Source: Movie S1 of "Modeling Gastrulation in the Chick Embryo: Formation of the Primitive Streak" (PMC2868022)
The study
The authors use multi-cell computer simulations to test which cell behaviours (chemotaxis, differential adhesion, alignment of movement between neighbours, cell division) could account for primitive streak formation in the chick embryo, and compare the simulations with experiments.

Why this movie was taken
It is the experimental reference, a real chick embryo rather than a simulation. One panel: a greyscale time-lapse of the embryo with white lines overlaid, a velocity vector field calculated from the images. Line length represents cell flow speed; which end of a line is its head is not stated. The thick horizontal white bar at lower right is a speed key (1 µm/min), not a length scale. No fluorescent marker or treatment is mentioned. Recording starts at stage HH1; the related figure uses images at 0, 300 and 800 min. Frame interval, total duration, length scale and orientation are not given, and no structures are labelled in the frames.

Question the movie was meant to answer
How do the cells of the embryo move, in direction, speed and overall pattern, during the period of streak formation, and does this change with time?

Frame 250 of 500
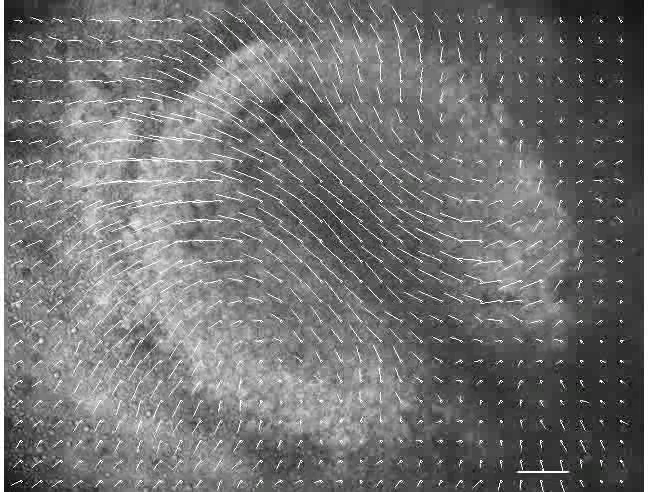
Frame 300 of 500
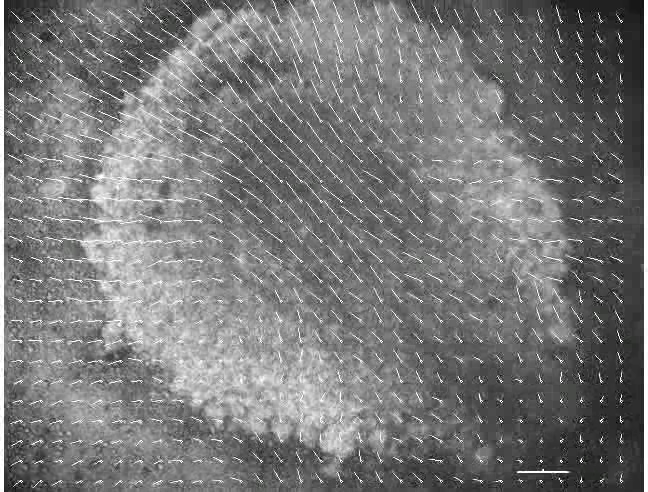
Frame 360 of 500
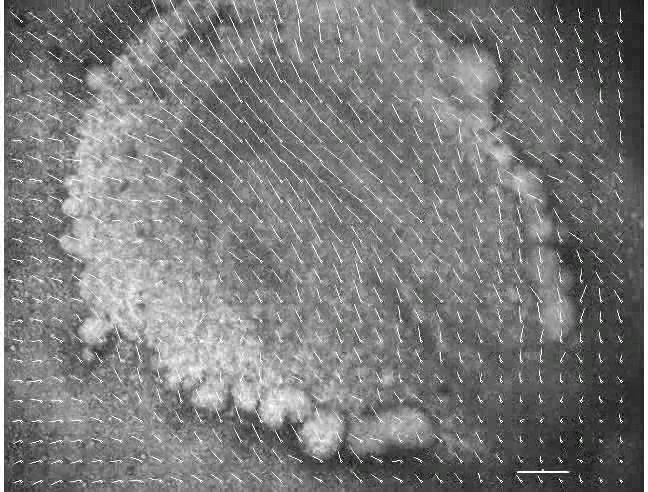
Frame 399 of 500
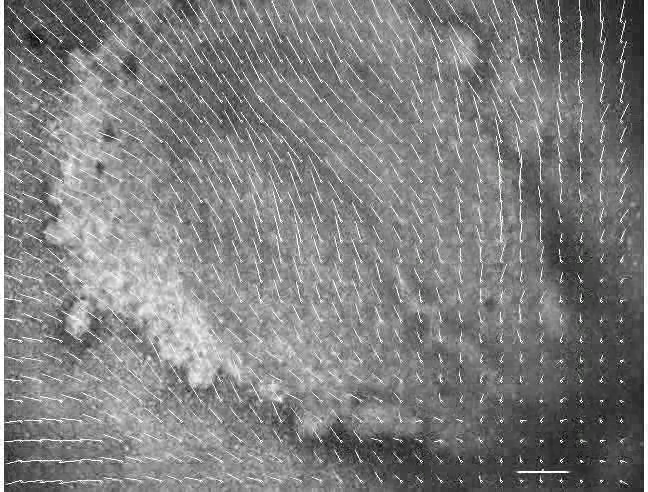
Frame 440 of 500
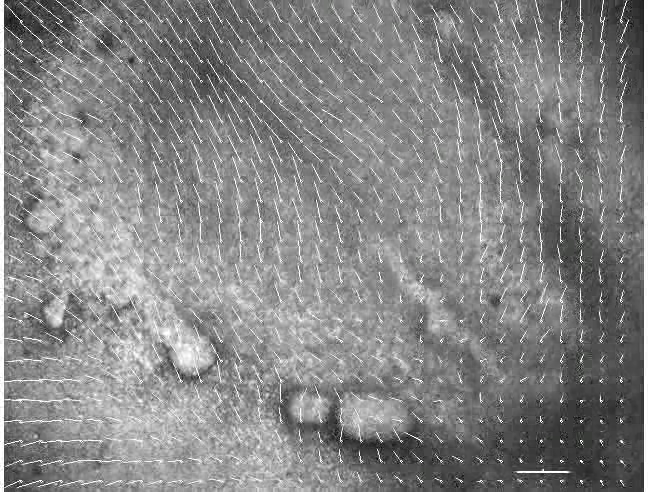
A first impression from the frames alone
The free edge of the horseshoe breaks into a row of similar-sized beads. A rather smooth granular edge first becomes scalloped, then forms rounded lobes of similar size and spacing. The thin far-flank limb becomes a string of beads. Such spacing suggests an instability of a cohesive tissue rim, like a liquid strip dewetting or a thread breaking into drops, and not random cell shedding. Stretch from the moving disc could trigger it. Probable germ-wall or lower-layer tissue behaving as a tense fluid would be a mechanical property that the background does not mention. Edge curling in culture is the main alternative.

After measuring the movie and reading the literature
Rounded lobes form on a chick tissue rim
In the one real chick embryo filmed, both limbs of a pale horseshoe-shaped tissue, probably its yolky lower layer, develop rounded lobes on their outer edge; four of seven lobes followed got bigger, and they sit too close together for a simple liquid thread breaking into drops, but the cause is untested.

The tests that would settle the cause (optical sections, a tissue label, reduced contractility, more embryos) cannot be run here, and the one that could, spacing against rim width, came out against the fluid reading.

What is seen: in the single real embryo, the outer edge of a pale horseshoe of tissue becomes lobed on 2 of 2 limbs. It is granular at frames 250-271, scalloped by 285-300 and lobed by 310-340. The lobes leave continuous tracks and modulate brightness more than parallel paths inside or outside the lower edge in 9 of 9 frames. No splice or repeated frame falls in the interval. Fig. 1I places the streak base at lower right, so the lobes lie on the two postero-lateral limbs. Matching figure to movie by eye gives about 2 min per frame.

The rest of the first description is weaker. Spacing beats a random row in only 3 of 9 lower-edge frames (310-330) and 0 of 9 far-limb frames once the hand-drawn path is jittered; these are consecutive frames without correction. Sizes span about 23-53 px by frame 380. Of 7 lobes followed, 4 enlarge, 2 shrink and 1 ends nearly flat; edge blur rises in the enlarging ones, so late values may include defocus, although 3 of 4 had already enlarged by frame 360 with little blur change. Of 5 clefts, 1 deepens clearly, 1 nearly vanishes and 3 are flat or mixed. The rim does not simply break into beads.

On the far limb the band narrows from 67 to 22 px while spacing stays 28-42 px. Spacing over width is about 0.7-1.5; a free liquid cylinder needs more than about 3.1 diameters (established theory). Thickness is unseen, and a supported or viscoelastic rim is not excluded, but nothing favours it strongly.

The most likely account is condensation or rolling of the free margin of a yolky lower layer in culture. Forward displacement of the hypoblast and its yolky, clumped nature are established; identity, rolling and culture effect are inferred. Folding is a serious rival. Most lobes later fade.

The feature is visible but uncommented in Fig. 1I; Figs. 7 and 8 show simulations only, and keyword searches of the text found no mention. The two other movies opened are simulations. The nearest opened paper, PMC7058932, covers the tissue but, in the passages read, not the lobes. What is left as new is a measured time course in one embryo, with a probably ordinary cause.

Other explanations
1. Folds or pleats of a continuous curled sheet, about 25%. For: touching lobes, one-sided dark shadow, narrowing rim, clefts that close as well as open. Against: some isolated round lobes with clefts all round by frame 380. The deciding test, optical sections, cannot be run.
2. Fluid-filled or dying-cell blisters, a culture effect, about 12%. For: smooth bright outlines, 4 of 7 enlarging, later fading. Against: granular texture in many lobes. Needs a viability label; not available.
3. Liquid-rim (Rayleigh-Plateau or dewetting) breakup, about 8% in total. The first reader's own test, spacing against rim width, came out against it: width falls threefold and spacing does not follow. Spacing/width is about 0.7 at frame 300, 1.1 at 340 and 1.5 at 350; a free liquid cylinder needs more than about 3.1 diameters (established theory), so the classical form fails by about twofold or more, even allowing for the oblique width measurement. The image gives band width, not thickness. The far limb is no more regular than chance in 0 of 9 frames' favour. For: early evenness in 3 of 9 lower-edge frames. A supported or viscoelastic rim is not excluded.
4. Focus, display or overlay artefact alone, about 5%. For: blur rises in the enlarging lobes. Against: lobes are sharp at 320-340, behave differently from neighbours, and modulate 9 of 9 frames more strongly than parallel paths.

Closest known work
Nearest opened paper on the tissue: PMC7058932 (passages read): yolky germ wall and its margin, hypoblast displaced forwards into the germinal crescent. Same probable tissue and movement; the passages read mention no lobes.
PMC2868022 (opened by keyword, figures viewed): same embryo; Fig. 1I shows the lobes without describing or measuring them.
PMC11785533 (passages read): clumped hypoblast islands and germ wall; cites an SEM study of the inner germ-wall edge (Andries 1983), not available here.
PMC12448309 (passages read): linear force-extension of chick endoderm and hypoblast; no rim breakup in the passages read.
PMC8046813 (abstract only): liquid rings on solids break into droplets; not tissue.
PMC5040479 (abstract only): liquid film dewetting; not tissue.
Left as new: only the time course and measurement of lobing on this one rim. Older chick literature was mostly outside the searchable set.

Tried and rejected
Automatic polar edge tracing was noisy and was replaced by hand-guided paths; these were then jittered, which weakened the spacing result: at frame 300 P 0.12, at 340 P 0.06, and only 3 of 9 lower-edge frames below 0.02. LoG blob counting mixed lobes with interior granules. Overlay-based length calibration was too weak (correlation 0.17-0.44; first attempt failed). Interior parallel paths can also give spacing near 30 px, at lower amplitude and mostly higher CV, so spacing alone is weak evidence. My earlier wording that the lobes generally swell was withdrawn: 4 of 7 do, and blur rises too. Searches for tissue-rim breakup returned mostly liquid physics.

